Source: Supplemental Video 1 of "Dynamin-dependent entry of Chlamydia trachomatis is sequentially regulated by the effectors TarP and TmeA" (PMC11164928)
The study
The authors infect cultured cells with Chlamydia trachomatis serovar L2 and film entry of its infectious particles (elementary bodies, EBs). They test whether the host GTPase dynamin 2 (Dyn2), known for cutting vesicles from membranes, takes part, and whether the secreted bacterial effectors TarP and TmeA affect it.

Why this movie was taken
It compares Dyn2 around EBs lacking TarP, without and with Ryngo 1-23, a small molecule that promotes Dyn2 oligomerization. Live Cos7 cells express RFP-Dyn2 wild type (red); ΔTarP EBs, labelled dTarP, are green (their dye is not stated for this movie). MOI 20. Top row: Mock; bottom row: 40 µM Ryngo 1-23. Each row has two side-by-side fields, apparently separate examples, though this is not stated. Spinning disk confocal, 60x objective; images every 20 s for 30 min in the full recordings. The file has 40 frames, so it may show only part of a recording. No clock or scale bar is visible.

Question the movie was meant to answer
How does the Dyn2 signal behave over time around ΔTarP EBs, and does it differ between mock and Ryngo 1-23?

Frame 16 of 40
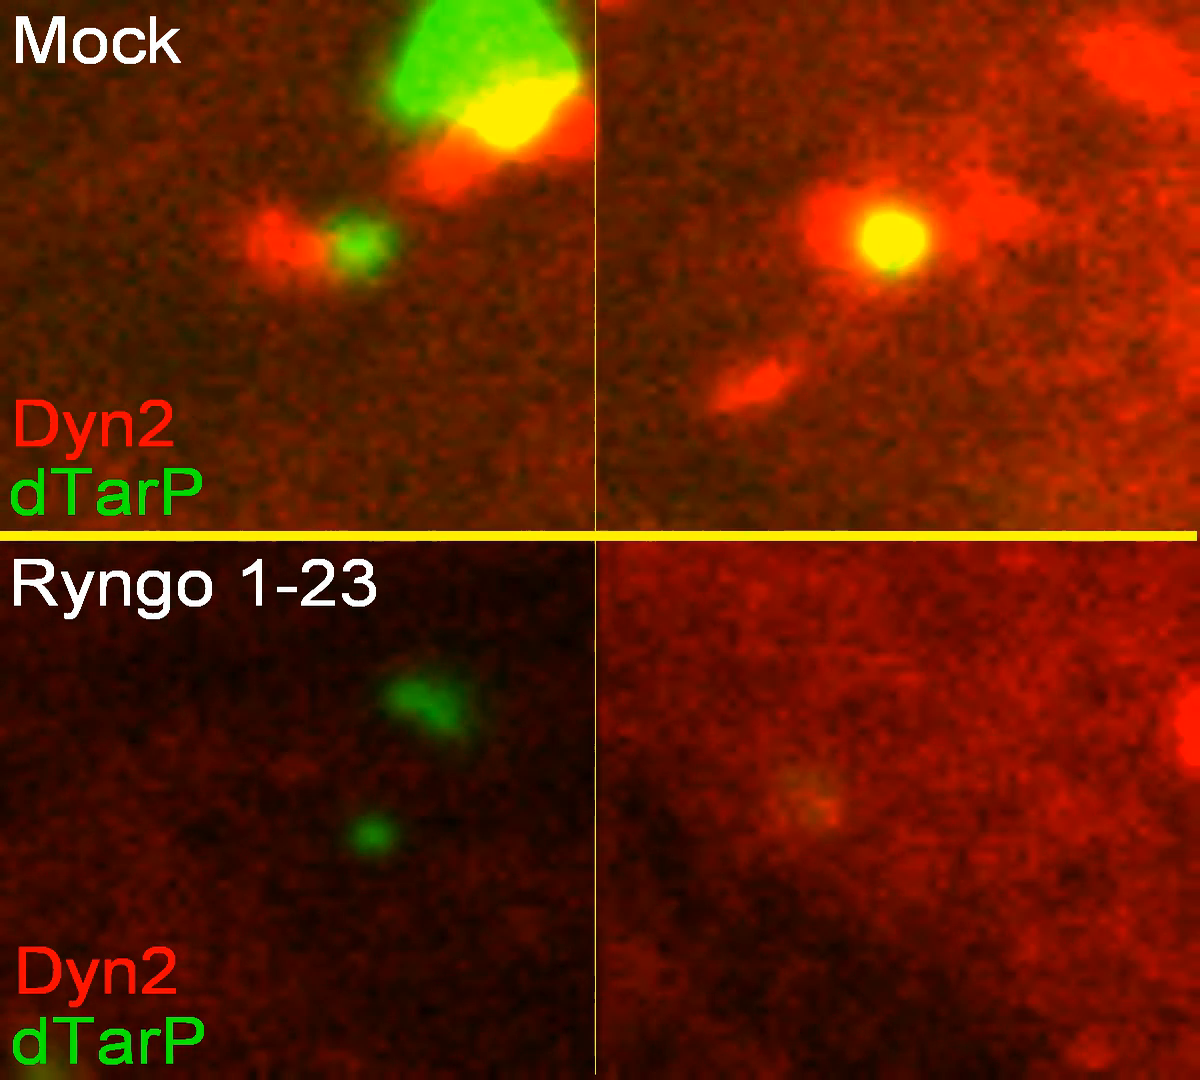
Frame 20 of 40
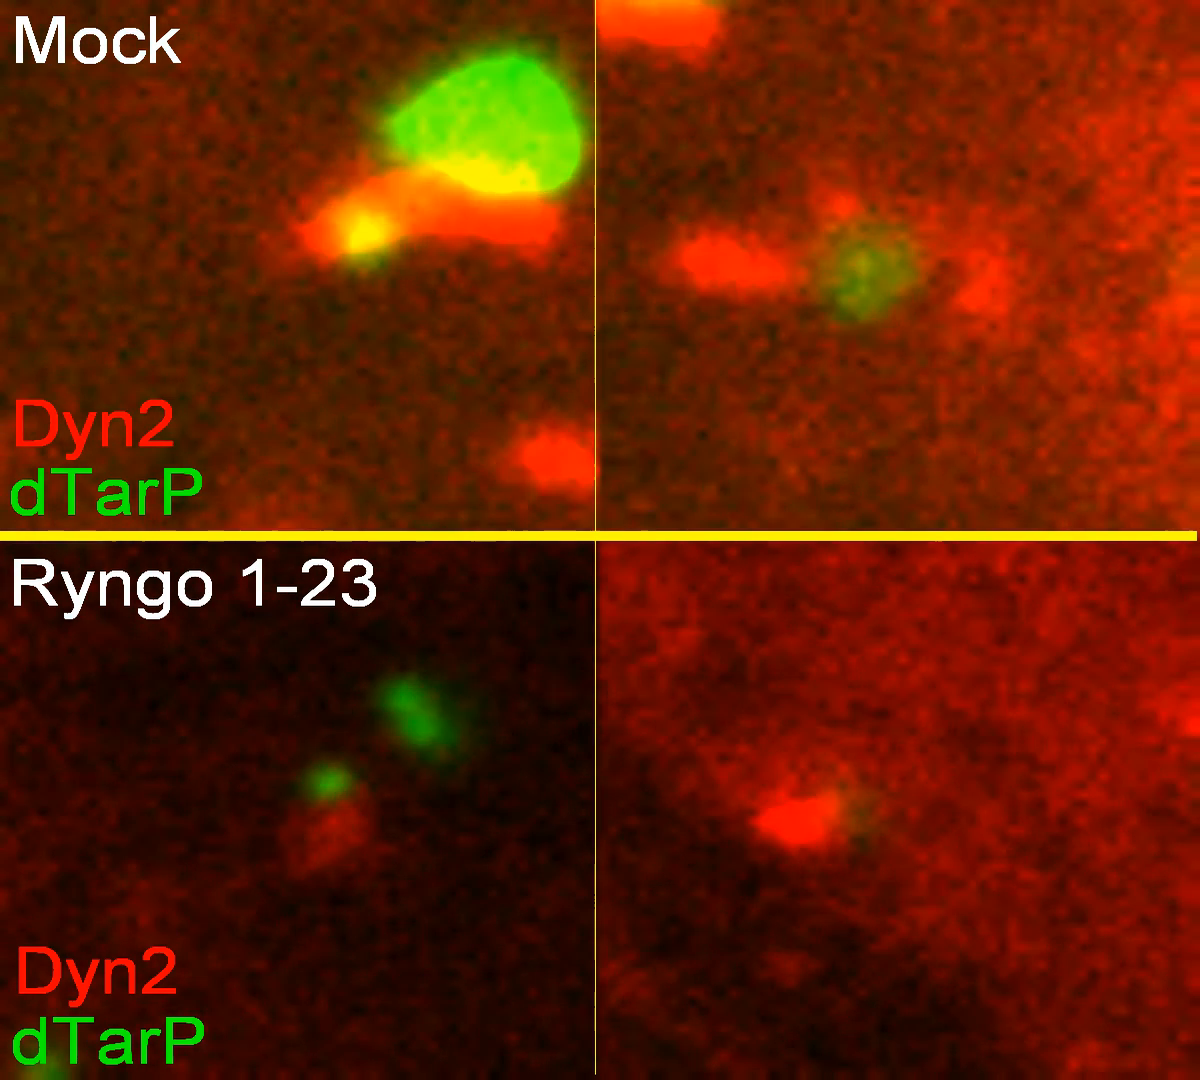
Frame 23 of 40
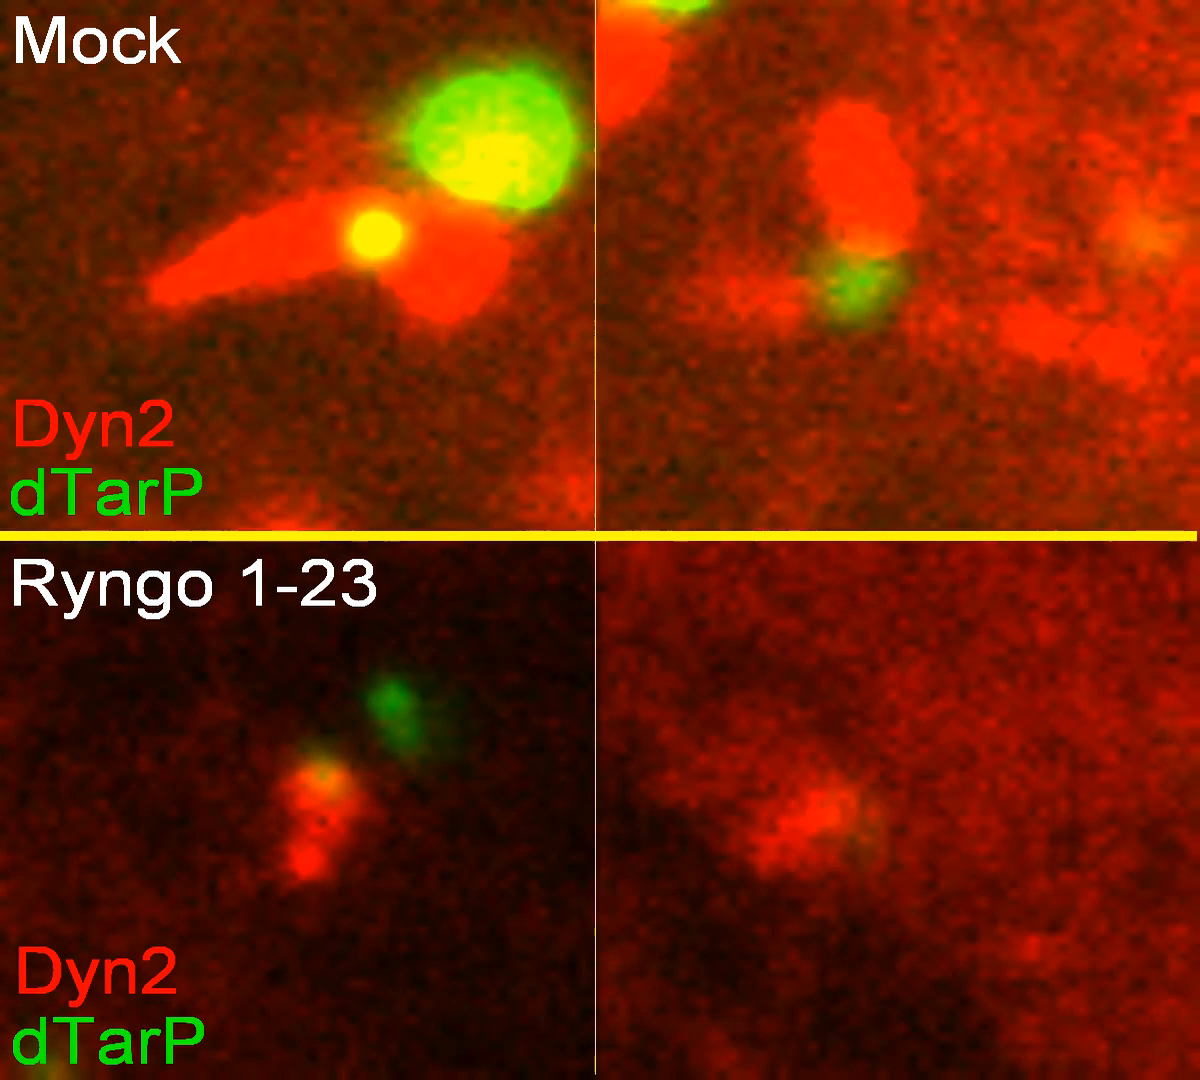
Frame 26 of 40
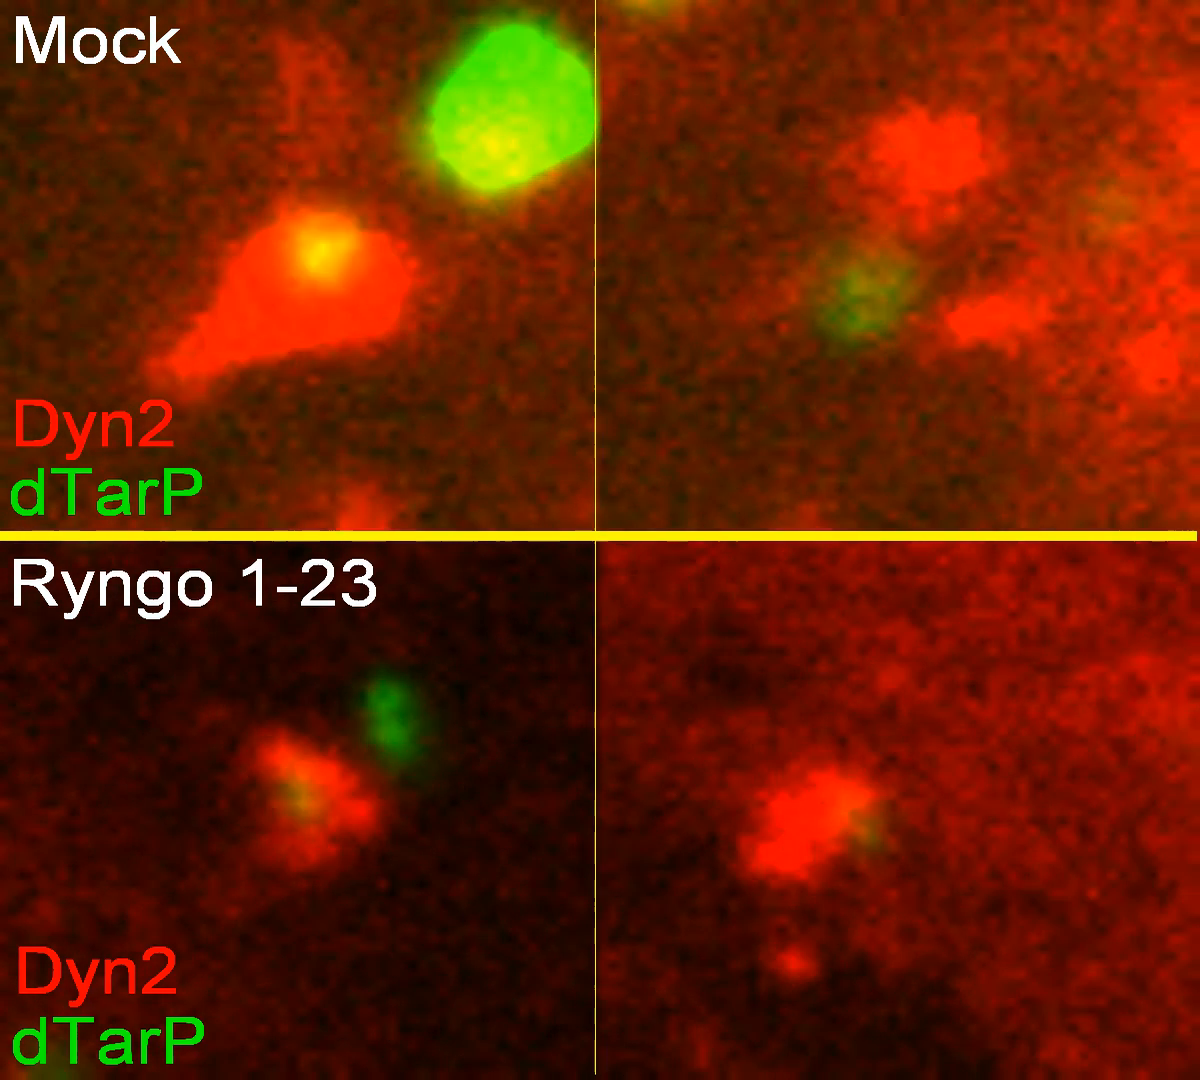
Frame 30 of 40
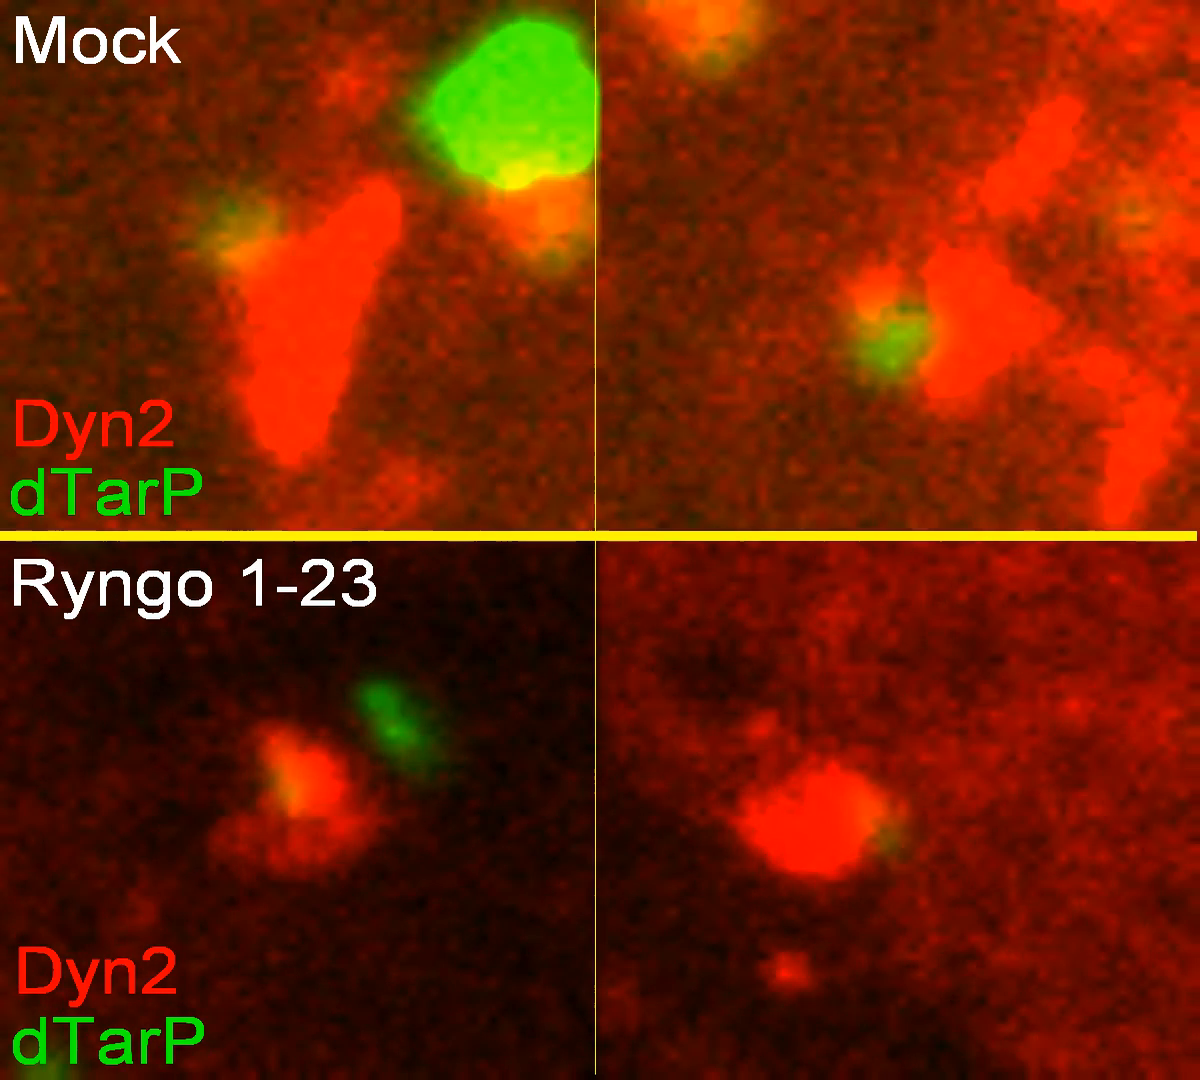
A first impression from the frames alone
Two untreated EBs share one sequence: Dyn2 converges and covers the EB, the EB turns dim and broad, then Dyn2 breaks up or pulls away. Seen: the longer-tracked EB is compact and strongly overlapped by Dyn2 in frames 13-17. It becomes dim and broad at 18, and the Dyn2 fragments over 18-20. The small EB is fully overlapped at about 20-25, dims over 26-29, and the Dyn2 mass stretches and leaves it as a rod at 29-32. The clump in the same region stays well defined during both changes, so a whole-field focus shift is a weak explanation, although a large saturated clump is a poor focus reference. Both EBs stay mostly dim afterwards, with only partial re-sharpening of the longer-tracked one (22-23, 35). My notes treated these dimmings separately as focus drift. The repeated order suggests a candidate capture, axial displacement and Dyn2 release event hidden among later Dyn2 cycles. Dyn2 leaving after membrane closure is established for endocytosis, but applying it here is inference.

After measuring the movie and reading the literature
Bacteria dim after dynamin-rich ruffles sweep over them
In one movie, two of two followed Chlamydia particles lacking TarP were swept over by a dynamin-rich membrane fold and then went lastingly dim, which is the loss of signal the paper already uses to score entry, but the movie does not establish a fixed order between dimming and dynamin loss or prove uptake.

What cannot be tested comes first. The movie is a single plane, so neither uptake nor the direction of movement can be shown, and two EBs cannot establish a fixed order.

In 2 of 2 followed mock ΔTarP EBs, a moving Dyn2-rich sheet covers the EB and the EB then becomes lastingly dimmer. Integrated green on the longer-tracked EB falls from 998 at frame 16 to 483 at frame 20 and then stays at 315-654. The small EB falls from about 740 at frames 21-24 to 236 at frame 29 and stays at 132-393. The small EB also broadens clearly; the longer-tracked one only modestly.

Focus matters more than the first reader assumed. The two mock backgrounds change together (r = 0.88), and so do the two EBs at frames 28-40 (r = 0.86). The fields are very likely crops of one recording with a jittering focal plane. This explains the re-sharpening and part of the small EB's fall. It does not explain the lasting falls, because the small EB stays compact and bright while the other dims, and the ratio of their signals then changes for good.

The claimed shared order is not supported. Dyn2 leaves the longer-tracked EB in the same step as its dimming or up to two frames before. On the small EB the dimming comes first by about one to four frames. Both channels are clipped, so the first case is unresolved. Dyn2 returns to that EB later without a further lasting drop.

The overlap-then-dim sequence appears in 3 of 4 other movies opened; the fourth was not examined for it. Among nine chosen wild-type tracks in Videos 4 and 5 the EB falls first in four, ties in one, follows Dyn2 in two, and Dyn2 never halves in two, one of which probably shows no lasting dimming. In Video 7, two chosen ΔTarP EBs dim after an actin sheet covers them while three uncovered neighbours stay constant. These were chosen by hand, not counted blind.

The paper already reports this. Loss of EB signal is its measure of entry. Supplemental Figs 2b and 4b show mock ΔTarP EBs crossed by Dyn2 ruffles and then dimming, and 4d,e give a kymograph and a duration of 260 +/- 120 s. It treats this as ruffle entry that does not require dynamin. Ford et al. describe a similar sequence for SNX9. The likeliest account is ruffle-associated uptake (65%); movement in z without uptake is not excluded (16%). What remains new is only an unresolved timing comparison in two EBs.

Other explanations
1. Ruffle motion lifts or pushes the EB in z without uptake: about 16%. For: EBs travel with the ruffle and remain visible to frame 40. Against: dimming lasts after the ruffle leaves. Not excluded.
2. Whole-field focus drift as the full account: about 8%. For: strong shared jitter (r 0.80-0.90) and a shared dip at frame 29. Against: main falls about 8-9 frames apart, L sharp while R dims, lasting change in L/R.
3. Dyn2-driven closure followed by Dyn2 release (first reader): about 8%. For: Dyn2 is on the EB before dimming and largely off soon afterwards, in both. Against: no consistent order in 2 EBs; Dyn2 returns to R; the left Ryngo EB dims at 31-32 with Dyn2 still about 130; the paper reports ΔTarP entry as insensitive to dynamin disruption. Unresolved timing means it is not refuted.
4. Bleaching, colour bleed or clipping: about 3% together. Bleed of red into green is faint, and a stepwise fall while the other EB stays bright does not fit bleaching. Clipping blurs timing by 1-2 frames.

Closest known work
Nearest opened: PMC11164928 (source), same mutant, reporter, ruffle overlap and EB dimming. What is left as new is only the frame-level comparison of EB dimming and Dyn2 loss in two mock ΔTarP EBs, which is unresolved. 
PMC12203932 (group's review, opened at passages): uptake read from loss of labelled EB signal; ΔTarP gives mini-ruffles and blooms; no new movie analysis. 
PMC5955597 (Ford 2018, opened at passages): wild-type L2 EBs near SNX9-rich ruffles, then SNX9 puncta overlap the EB and dissipate about 400 s later; SNX9 rather than Dyn2, not ΔTarP. 
PMC10571596 (preprint), PMC8355319 (macropinosome sealing), PMC9653092 (dynamin review): not opened, search listings only.

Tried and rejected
Whole-field focus shift as sole cause: rejected by the offset of the two falls and the lasting L/R change, though shared jitter is real. A fixed EB-then-Dyn2 order: not supported by 2 EBs in this movie (tie or Dyn2 first, and EB first) and mixed in 9 other tracks (4 EB first, 1 tie, 2 Dyn2 first, 2 without Dyn2 fall). My earlier statement that the two orders are opposite was too strong, because R is a tie by the midpoint measure. The clump as focus reference: dropped, saturated. Ryngo EBs as controls: the left one dims with Dyn2 present; the right is too dim to track reliably. Unused or weak tracks: Video 7 e1 after frame 217 (jumps), L widths after frame 30, wort2 half-fall. Video 4 and 5 tracks were checked by eye only in part.

